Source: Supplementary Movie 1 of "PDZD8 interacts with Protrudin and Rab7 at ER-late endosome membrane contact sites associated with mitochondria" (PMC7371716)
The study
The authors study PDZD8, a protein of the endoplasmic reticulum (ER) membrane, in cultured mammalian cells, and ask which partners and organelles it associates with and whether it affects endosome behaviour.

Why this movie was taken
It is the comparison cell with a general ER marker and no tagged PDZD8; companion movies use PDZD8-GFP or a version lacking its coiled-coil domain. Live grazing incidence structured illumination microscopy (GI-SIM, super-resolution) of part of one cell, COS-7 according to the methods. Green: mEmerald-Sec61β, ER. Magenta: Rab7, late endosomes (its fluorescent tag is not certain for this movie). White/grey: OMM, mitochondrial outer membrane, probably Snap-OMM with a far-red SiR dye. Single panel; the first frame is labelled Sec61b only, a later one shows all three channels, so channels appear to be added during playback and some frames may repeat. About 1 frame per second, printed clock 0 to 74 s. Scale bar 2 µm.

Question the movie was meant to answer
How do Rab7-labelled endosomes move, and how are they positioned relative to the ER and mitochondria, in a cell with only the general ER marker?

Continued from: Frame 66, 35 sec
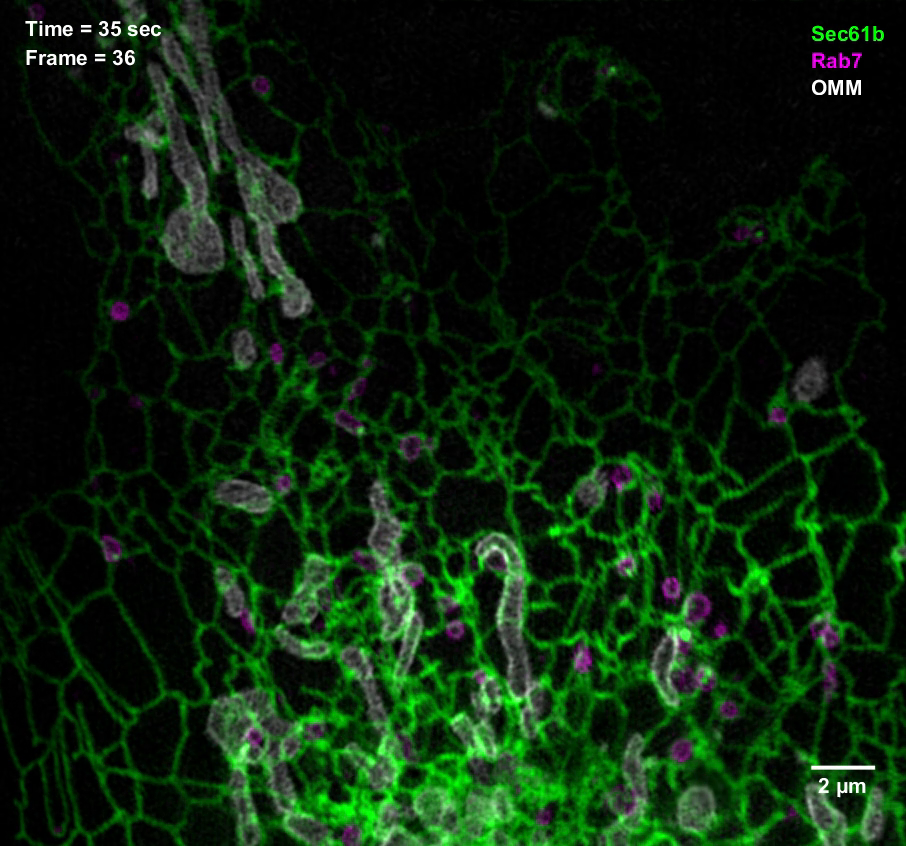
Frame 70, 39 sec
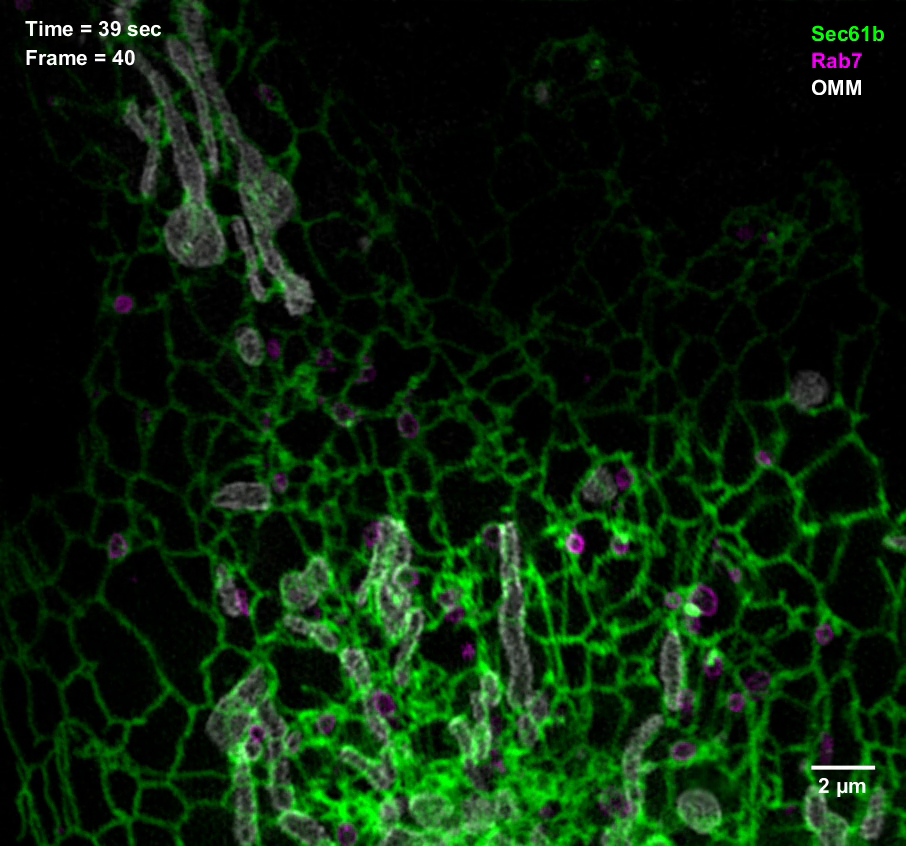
Late endosomes keep shuttling both ways. The one climbing from the dense centre covers about 3.6 µm outward, over 2 µm of it in the first second and then in slower bursts, while another moves about 3 µm inward and reaches the large endosome. Kinesin- and dynein-driven runs on neighbouring microtubules would explain both.

The Sec61β-dot endosome pauses, then turns back, and by 38 s lies against the large one again, so that separation was reversible too. The dot now faces forward, on the same outer side as before. Drag alone therefore does not explain its position, as I had suggested; a fixed attachment, or a shared ER contact between the two endosomes, fits too.

The hooked mitochondrion straightens into a long rod by 38 s, yet the Rab7 body from its bend stays beside its tip, shifting outward about 0.8 µm with it. Rab7 signal has kept to that bend since the start, weakly at times, so the pairing outlasts several coilings and does not need a coil. This favours a link over caging. Two other endosomes keep curved ER pieces against them, suggesting ER contact that persists through small movements.

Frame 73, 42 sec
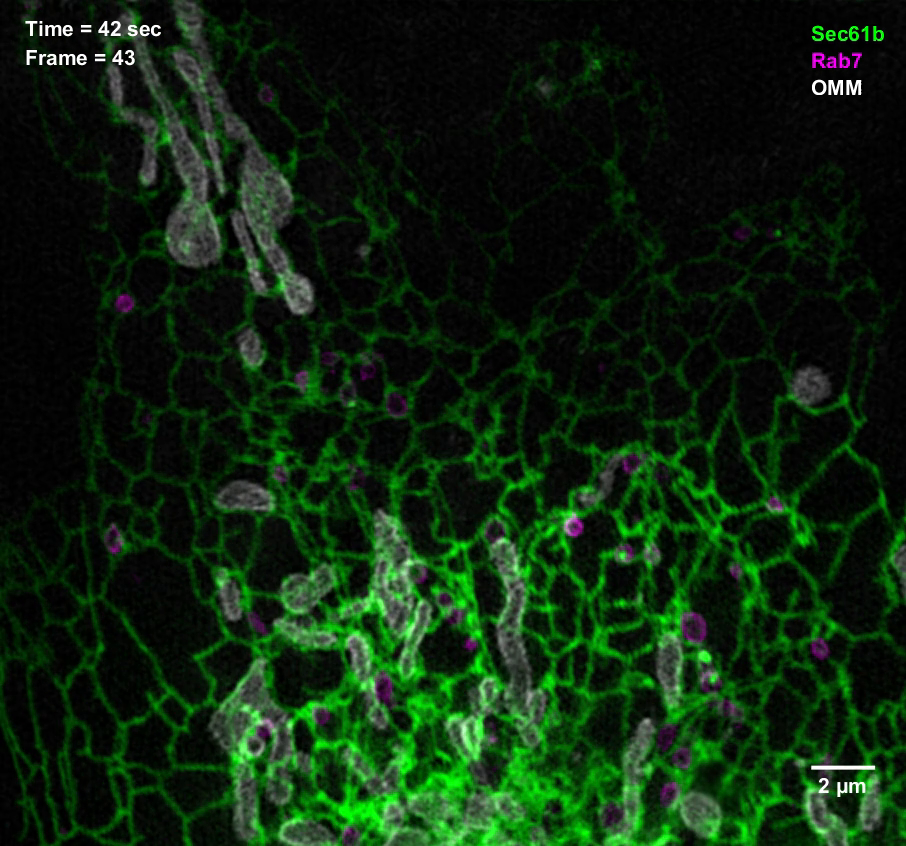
The gathering around the large endosome is being pulled apart in both directions. The Sec61β-dot endosome and the large one first shift inward together for 2 s. The dot then moves on, leaving their centres about 1 µm apart, so any shared ER contact between them was not durable. The dot stays on its endosome's outer side until the endosome crowds against an ER-capped neighbour and their Rab7 outlines blur. This supports fixed attachment over drag, though which body the dot now touches is unclear. A small neighbour probably leaves outward, about 1.5 µm in 2 s.

Mitochondrial partnerships also differ. A rounded mitochondrion unfolds within a second into a rod, later a bent tubule, with an endosome at its outer tip throughout, favouring a link or shared pull. The long mitochondrion's tip draws back about 0.6 µm while its endosome stays put, the contact sliding from side to apex, so that association is not rigid. Two other endosomes simply leave their mitochondria, one about 0.8 µm in the last second.

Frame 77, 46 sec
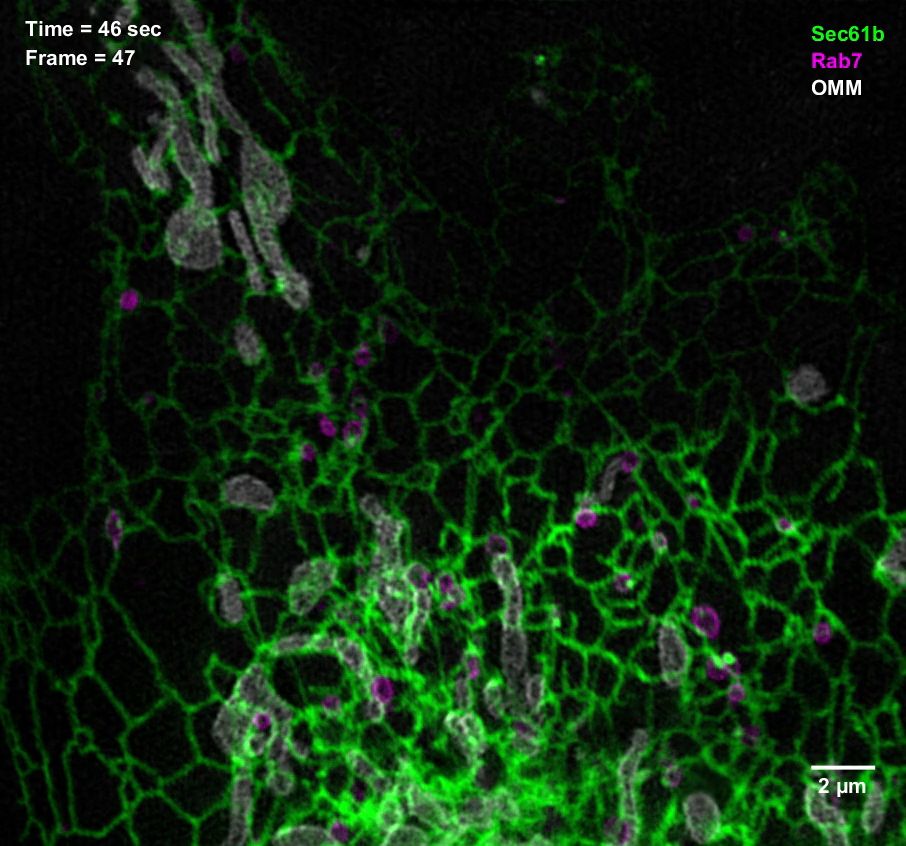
Late endosomes settle at mitochondrial ends for several seconds while motors keep re-sorting others nearby. The bent mitochondrion keeps its outer-tip endosome, and a bright Rab7 endosome closes the small gap at its other end by 43 s and stays there. The long mitochondrion also keeps an endosome at its apex. Links or shared tracks fit these pairings, and neither organelle moves far enough to tell them apart.

The crowd around the Sec61β-dot endosome now shows two bright Sec61β patches side by side from 44 s. Each of the two touching endosomes probably carries its own ER piece, although one patch could have reshaped. A smaller ER-capped endosome separates from its neighbour, from about 0.9 to 1.7 µm, and keeps its cap, so ER association outlasts endosome pairing there.

Near the mitochondrial cluster, three small endosomes compact into a tight group without evident fusion. Farther out, one moves inward about 1.6 µm in 2 s while another probably heads outward. Two mitochondria come to form one arch by 45 s; alignment or overlap is as likely as fusion.

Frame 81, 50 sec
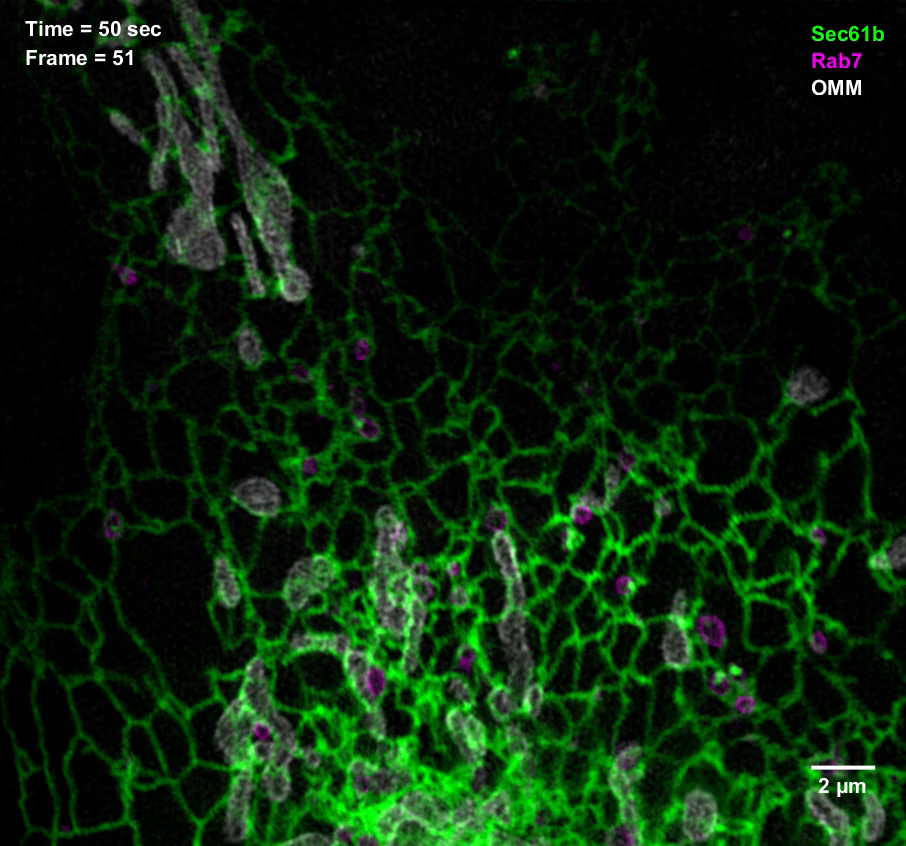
The long mitochondrion and the late endosome at its apex now move outward together by about 0.7 µm, mostly between 47 and 49 s. Their earlier sliding argued against a rigid anchor, so a loose link or shared pull fits best. The bent mitochondrion still has endosomes at both ends. A small Sec61β body travels about 2.5 µm toward one of them, fastest in the first second. It carries a second marker, but Rab7 and OMM look alike over Sec61β. A Rab7 fringe at 47 and 50 s makes a small late endosome with ER more likely than a mitochondrial fragment.

One endosome probably leaves a small outer group after 48 s, runs about 1.5 µm inward to a branched mitochondrion's tip, and slides along it by 50 s, suggesting brief contact along a shared track.

The two bright Sec61β patches persist and spread apart, supporting separate ER pieces. An oval mitochondrion extends a thin process about 1 µm outward, probably motor-pulled. The mitochondrial arch again looks divided at its bend, favouring alignment over fusion.

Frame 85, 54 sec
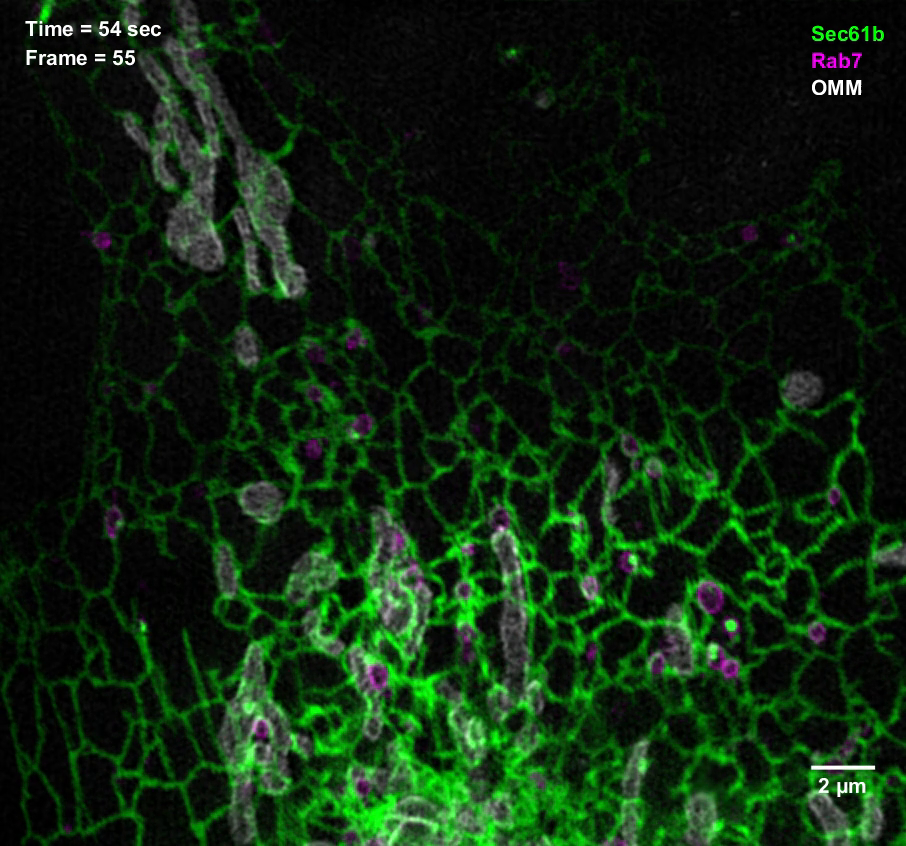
The crowded pair of late endosomes now splits, showing that two Rab7 bodies each carry Sec61β. Within a second of 50 s, one shifts about 1.2 µm outward with a bright dot and settles beside the large endosome; the other keeps its own patch. Rab7 surrounds the moved dot by 54 s, which revives internal ER cargo as an explanation, although overlying attached ER remains possible.

The bent mitochondrion straightens by 52 s and swings off its inner endosome, which then runs about 2.3 µm inward in 2 s; a small gap opens at its outer tip too. Those pairings were therefore temporary. The long mitochondrion keeps its apex endosome, while another late endosome travels outward to the foot of the oval mitochondrion.

Near the cell's side, the bright tip of an ER tubule runs about 2.4 µm in the first second and 1 µm in the next, stalls near 53 s, then resumes. The tip carries Rab7 or OMM signal besides Sec61β, so a small motor-driven organelle may be towing the tubule. Such speed suits motors better than a growing microtubule tip, which is usually slower. Elsewhere, 30–50% of ER tubule extensions ride on late endosomes or lysosomes (PMC8472773).

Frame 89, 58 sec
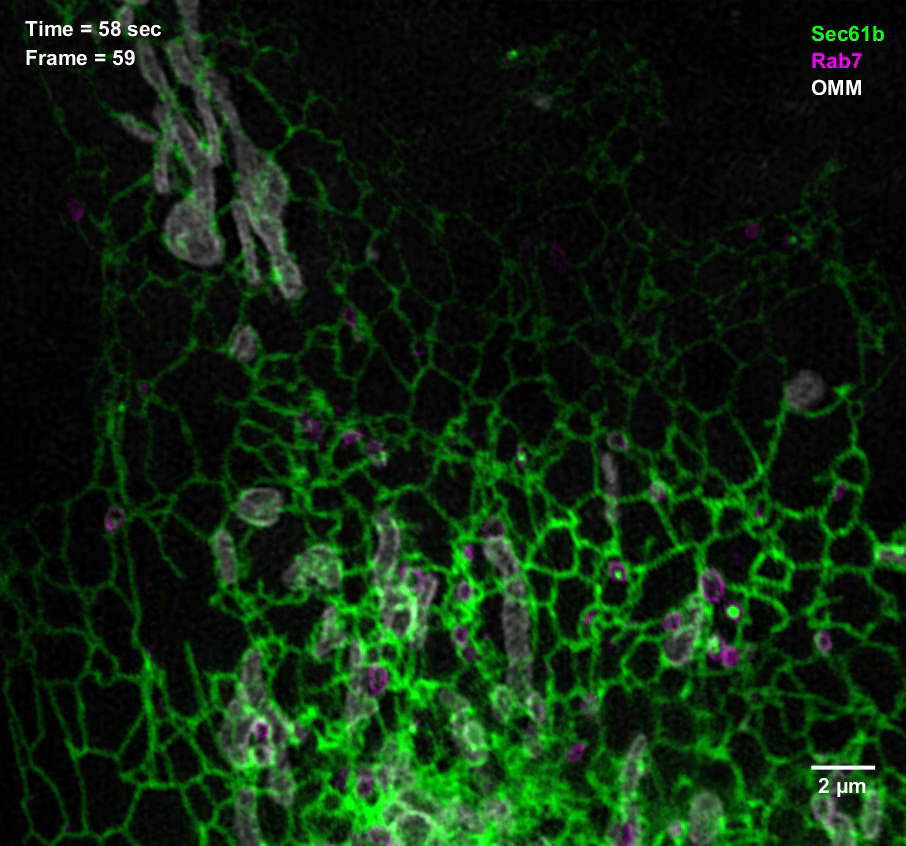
Motors redistribute both ER and late endosomes in this interval. The ER tubule near the cell's side extends on, its bright tip covering about 1.9 µm in the first second and probably reaching a junction by 56 s, about 3 µm in all, with a long tubule left behind. The tip still bears Rab7 or OMM signal at 55 s, in keeping with towing by a small organelle.

A small Rab7 endosome with a bright Sec61β spot leaves an ER junction after 55 s and runs about 2.5 µm outward in 3 s. The spot trails at 56 s but leads at 57 s, so passive drag cannot explain every such association; a firm attachment, or a motor pulling the ER piece, could.

Beside the large endosome, the other dot hardly moves. Its Rab7 rim thins at 55–57 s but shows again at 58 s, so this does not decide whether the ER lies inside.

Along the oval mitochondrion, an endosome slides about 1.3 µm outward while staying at its side, suggesting a mobile contact or shared track. The long mitochondrion's tip bends with its apex endosome following, consistent with a loose link. The endosome that left the straightened mitochondrion's inner end probably runs almost 3 µm farther inward after 56 s.

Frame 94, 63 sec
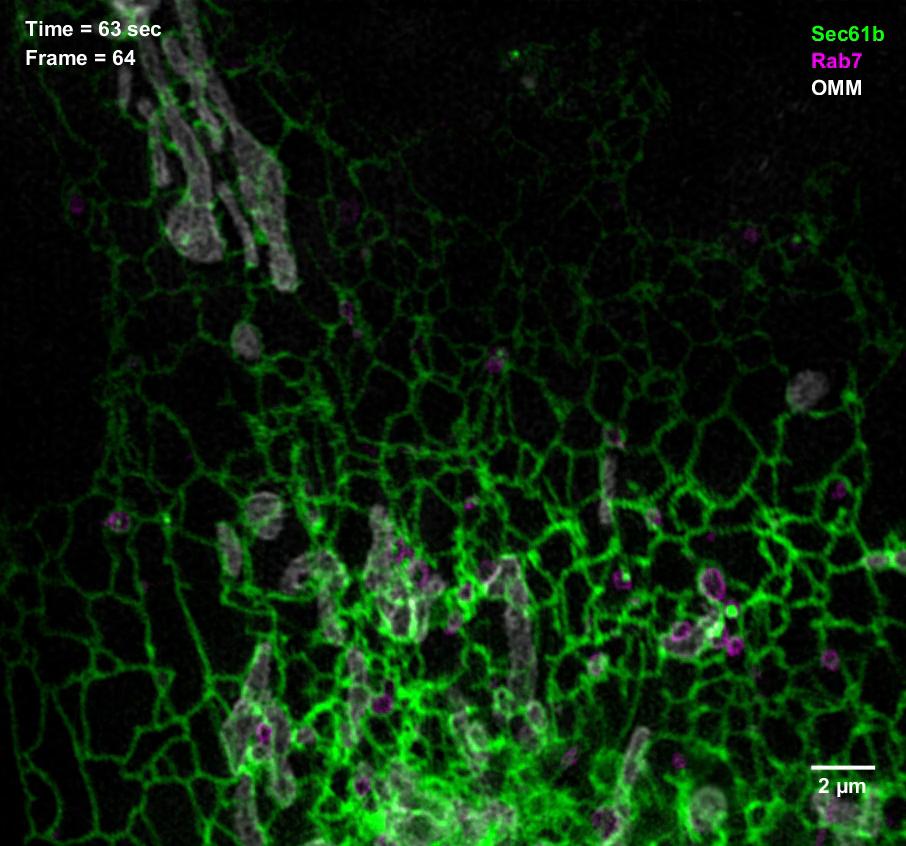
A late endosome and its mitochondrial partner now bend together. Until 61 s the Rab7 body sits on the long mitochondrion's apex. By 62 s the tip folds into a hook, and by 63 s the endosome has moved about 1.4 µm inward, still against the tip. That favours a flexible link over chance overlap, though one motor pull on both remains possible.

Elsewhere motors work both ways. One endosome probably leaves the small outer group, crosses sideways, then runs outward at over 1 µm/s after 61 s. A neighbour carrying a Sec61β dot creeps inward until 61 s, then covers about 1.6 µm in a second to lie beside a mitochondrion. Its dot seems to lead, again not simple drag.

The large endosome stays put beside its Sec61β dot, while the nearby mitochondrion stretches to touch the dot, creating a possible three-organelle neighbourhood. Near the cell's side, a free-ended ER tubule probably lengthens by up to 4 µm to reach a cross-tubule, where a new junction could form.

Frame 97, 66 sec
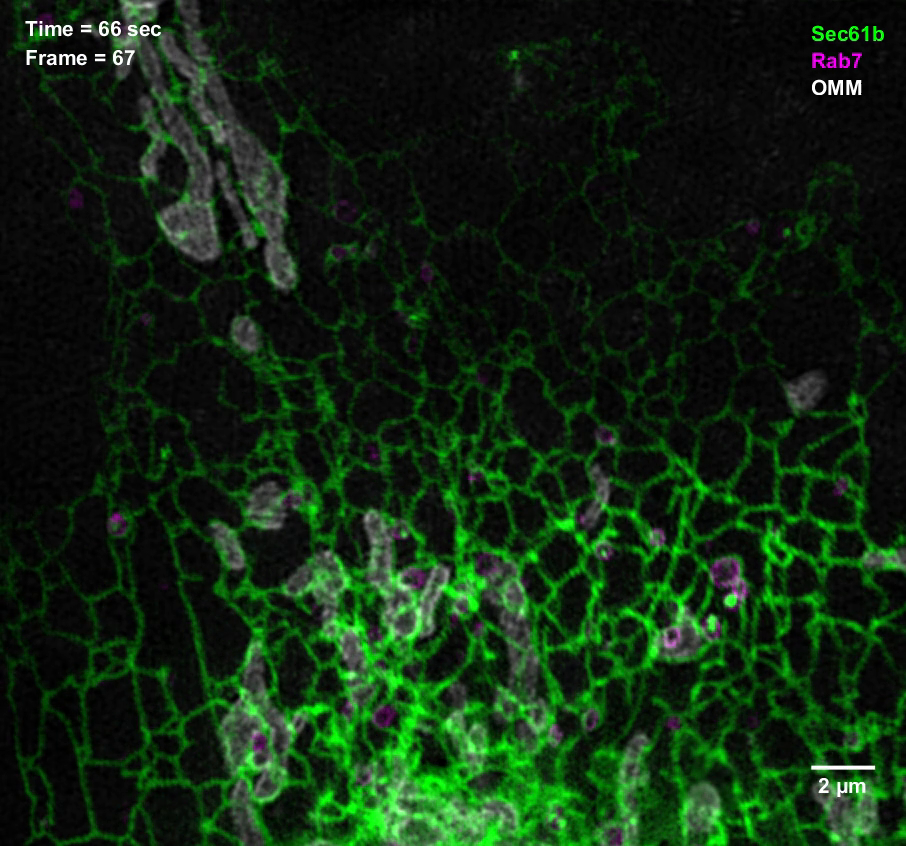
Late endosomes trade partners around ER pieces that stay put. A small Rab7 body moves about 1.7 µm outward past the bright Sec61β dot, fastest between 64 and 65 s, and presses against the large endosome without evident fusion. The dot barely shifts, so it was not firmly fixed to that body. The nearby mitochondrion shortens after 64 s and parts from the second Sec61β patch, so the three-organelle neighbourhood was brief. It keeps another Rab7 endosome on its surface.

Near the rod-shaped mitochondrion, an endosome with a Sec61β dot moves outward about 1.4 µm after 64 s. A fainter Rab7 body appears just ahead and reaches the rod's inner tip by 66 s; division is possible, but a separate endosome entering focus fits too.

Motors still work both ways: one endosome runs about 2 µm inward in 2 s, while another probably runs 3.5 µm outward in 3 s. The long mitochondrion keeps its tip endosome, and the ER remains continuous.

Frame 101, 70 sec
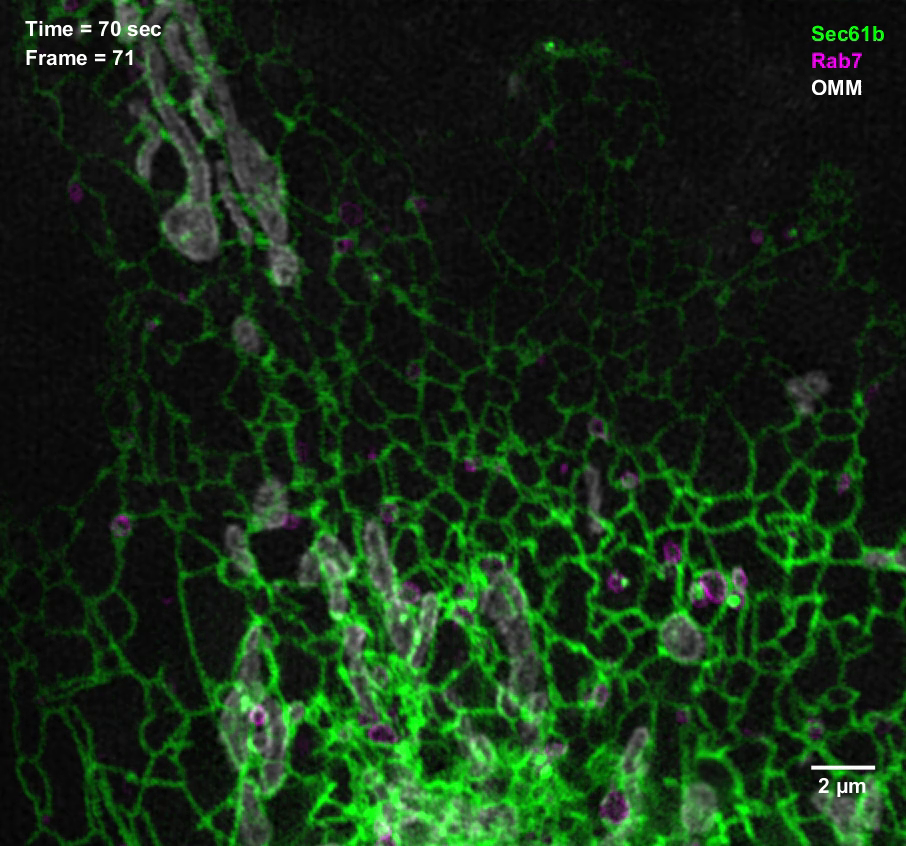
The mitochondrion beside the large late endosome now loses the Rab7 body that sat on it, and rounds up as they part. The endosome shifts to the outer side by 68 s, when the mitochondrion is drawn to a point there. By 69 s it is clear of a compact, rounded mitochondrion, ending about 2.6 µm outward of its start. A brief link that stretched and released would explain this, although independent shape change is possible.

Meanwhile the second Sec61β patch moves about 1 µm to the large endosome, so two ER-bearing spots now flank it. The gathering thus keeps reassembling, with Rab7 bodies still separate.

The dotted endosome near the rod-shaped mitochondrion turns back inward by about 1 µm, its dot shifting from the trailing edge to the side, as rotation or a mobile ER contact would allow. The fainter body at the rod's inner tip is gone by 67 s, making that contact fleeting. The long mitochondrion, by contrast, keeps its tip endosome.

